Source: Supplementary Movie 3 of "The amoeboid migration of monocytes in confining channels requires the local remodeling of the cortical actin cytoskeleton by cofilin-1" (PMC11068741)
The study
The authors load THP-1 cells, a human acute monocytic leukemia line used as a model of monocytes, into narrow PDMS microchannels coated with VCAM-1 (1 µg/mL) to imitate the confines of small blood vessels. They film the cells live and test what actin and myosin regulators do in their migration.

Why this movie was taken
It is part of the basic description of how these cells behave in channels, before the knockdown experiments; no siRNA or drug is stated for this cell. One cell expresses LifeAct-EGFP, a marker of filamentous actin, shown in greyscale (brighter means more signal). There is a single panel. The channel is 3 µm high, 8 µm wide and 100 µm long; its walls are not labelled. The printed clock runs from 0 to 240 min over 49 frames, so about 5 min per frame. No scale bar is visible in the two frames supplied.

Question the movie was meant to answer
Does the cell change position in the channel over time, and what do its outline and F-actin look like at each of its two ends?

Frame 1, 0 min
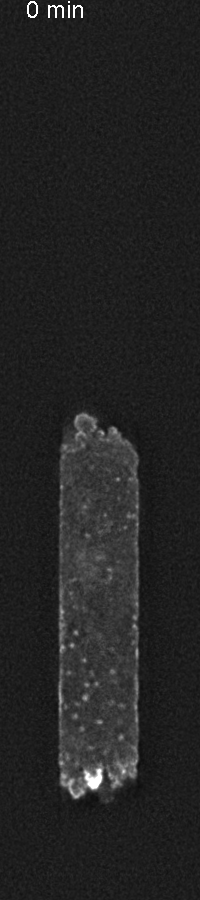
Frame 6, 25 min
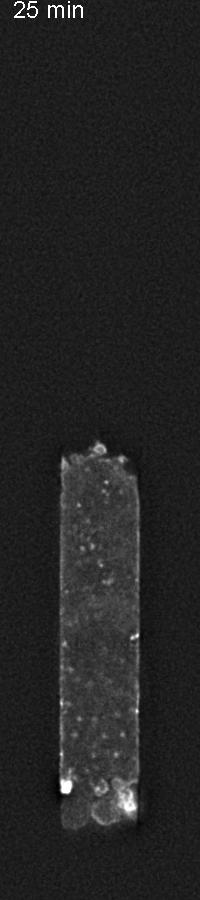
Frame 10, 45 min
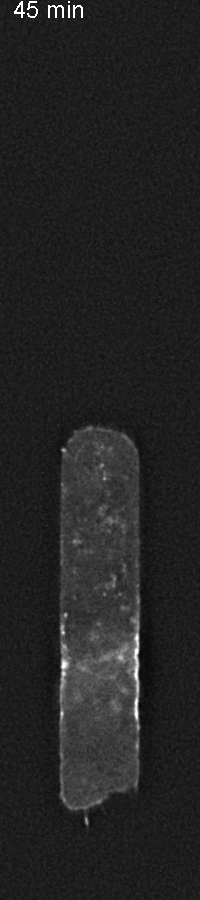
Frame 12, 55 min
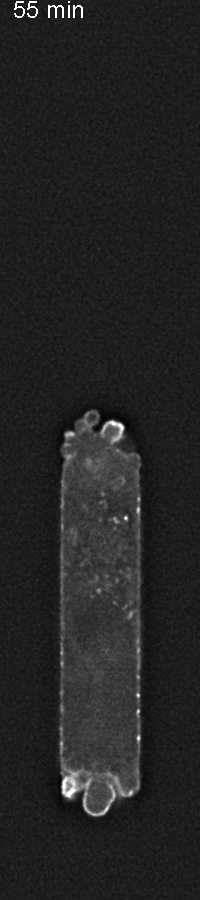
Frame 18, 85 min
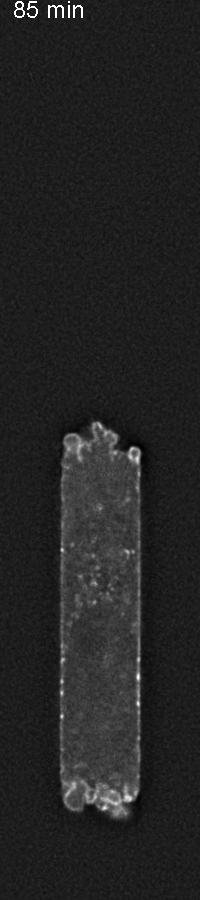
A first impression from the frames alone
Blebbing stops at both ends at once, a transverse F-actin band appears, and both revert within 5 min. Seen: at 40 min both ends bleb. At 45 min one end is a smooth dome, the other a smooth slope with a thin strand, and F-actin marks a band across the cell and stretches of both walls. At 50 min blebs are back and the band is gone. Inference: ends nearly 40 µm apart switched together, which suggests a whole-cell change in pressure or cortical state (for example a calcium or RhoA pulse) and not local bleb turnover. A band that squeezes cytoplasm forward, or a sudden fall in pressure with re-anchoring of the cortex, would both fit. The background does not predict this.

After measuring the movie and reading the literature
A cell briefly pulls actin to its middle
In one frame of a four-hour movie of one squeezed monocyte, nearly all bright actin and blebs were missing from both ends while actin was bright across its middle and along the nearby walls; five minutes later blebs were returning and the band had gone.

What is missing comes first. There is one full event, in one of 49 frames of one cell, and none in the five other movies, which add only two further LifeAct cells. There is no calcium, myosin or nuclear marker and nothing faster than 5 min. The event is seen; its cause and exact synchrony are untested.

The cell is a non-motile THP-1 monocyte that fills its channel and blebs at both ends for nearly the whole four hours. At 45 min the upper end is a smooth dome, the lower end a bleb-free slope with one strand, and an oblique F-actin belt crosses the cell behind mid-length, joined to thickened stretches of both side walls.

F-actin excess at each end is the lowest of the movie, about a tenth of its median. In the same frame the mid-zone interior and wall are the brightest and the front-half wall the faintest. From 40 to 45 min excess at the ends falls from 73 to 7 and in the middle rises from 30 to 115, while total signal stays level. Several measures are weaker: end loss is within about 1.6 robust SD before detrending, a generic band score does not single the frame out, and the rear wall brightens too. The mid-zone was chosen after seeing the frame.

A splice is excluded. Defocus is unlikely: edges are crisp and haze visible in neighbouring frames is absent, though my numerical haze test was inconclusive. At 50 min the belt is gone and blebs are back, but end F-actin is full only at 55 min, and the upper end had been fading for 10 min. 'Both revert within 5 min' is right for shape and belt, not for amount.

Frame 46 is a partial echo without a belt. After detrending the ends are only weakly related across the movie, so routine coupling is not shown.

The best reading is a brief linked redistribution of actin, about 75%. The nearest opened paper, on calcium-mediated actin reset (PMC5140269), matches the reciprocity and reversal but not the bright walls, hence about 35% for that cause. A central pool competing with protrusion actin, known in confined dendritic cells, is the main rival. A contractile squeeze fits less well because pressure should promote blebs.

Figure 1, the supplementary legends and the text read do not report it; Figures 2-5 were not opened. What is new is one apparently spontaneous case, with bleb loss at both ends of a confined monocyte. Imaging every few seconds with calcium and myosin reporters in many cells would decide.

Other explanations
1. Central actin pool competing with protrusion actin (DOCK8-type; PMC12307229). For: confined leukocytes, pool between front and nucleus, negatively coupled to protrusion actin. Against: described for leading-edge lamellipodia, not for blebs lost at two opposite ends; dendritic cells, not THP-1. About 25%.
2. Contractile actomyosin ring or RhoA pulse. For: belt joins thickened cortex on both walls. Against: contraction should raise pressure and favour blebs; no furrow seen. No myosin marker. About 15%.
3. Independent bleb turnover plus an ordinary wall patch. For: 1 event only; one-sided wall patches occur (frames 31, 42, 46); the ends vary widely, and once detrended are only weakly related (rho 0.28, p=0.05; 0.20, p=0.18 without frames 10 and 46), so routine coupling is not shown. Against: both ends, both walls, mid-zone and thin front cortex are all extreme in the same frame. About 15%.
4. Focus or deconvolution artefact. For: widefield deconvolved data, plane varies between frames, numerical haze test inconclusive. Against: crisp outline and walls, no visible haze, steady total signal. About 10%.
A sudden pressure fall cannot be separated from the best reading: cortex loss would itself lower tension.

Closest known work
Nearest opened: PMC5140269 (passages), calcium-mediated actin reset, eLife 2016. Same: transient reciprocal loss of cortical actin and gain at the ER/perinuclear region, reversal within 5 min, inducible by mechanical probing. Differs: evoked; the passages read show no spontaneous arrest of blebs at both ends of a confined monocyte and no wall-joined belt.
PMC12307229 (passages), Nat Immunol 2025. Same: confined leukocytes, central actin negatively coupled to protrusion actin. Differs: dendritic cells, leading edge, no bipolar blebs.
PMC9016622 (passages): compression or a Piezo1 agonist reduces thrombin-induced blebbing. Same: a calcium-linked route to less blebbing. Differs: stimulated breast cancer cells, no transverse band in the passages read.
PMC7817837 (not opened; abstract): local calcium rise in expanding blebs, not arrest.
Left as new: one apparently spontaneous event in a channel-filling monocyte, with bleb loss at both ends and a mid-cell belt joined to both walls.

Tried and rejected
Duplicated or spliced frame: rejected. Defocus: disfavoured by eye and by steady total signal; the numerical haze test was unvalidated and inconclusive. Outline roughness: works at the upper end only, lower end scores rough. Generic band detector: weak, picks up bleb necks and puncta; the fixed mid-cell zone used instead was chosen after seeing frame 10, so its rank is descriptive. Routine coupling of the two ends: raw r 0.65 is mostly shared decline; detrended rho 0.28, p=0.05, and 0.20, p=0.18 without frames 10 and 46, so not claimed. Joint end drop elsewhere: -0.70 in Movie 1 (frame 34, front in the chamber, score not valid), -0.25, -0.14 and -0.29 in Movies 4, 5 and 2, against -2.28 at frame 10. Frame 46 as a second event: rejected (only -0.47; blebs remain, no clear band).

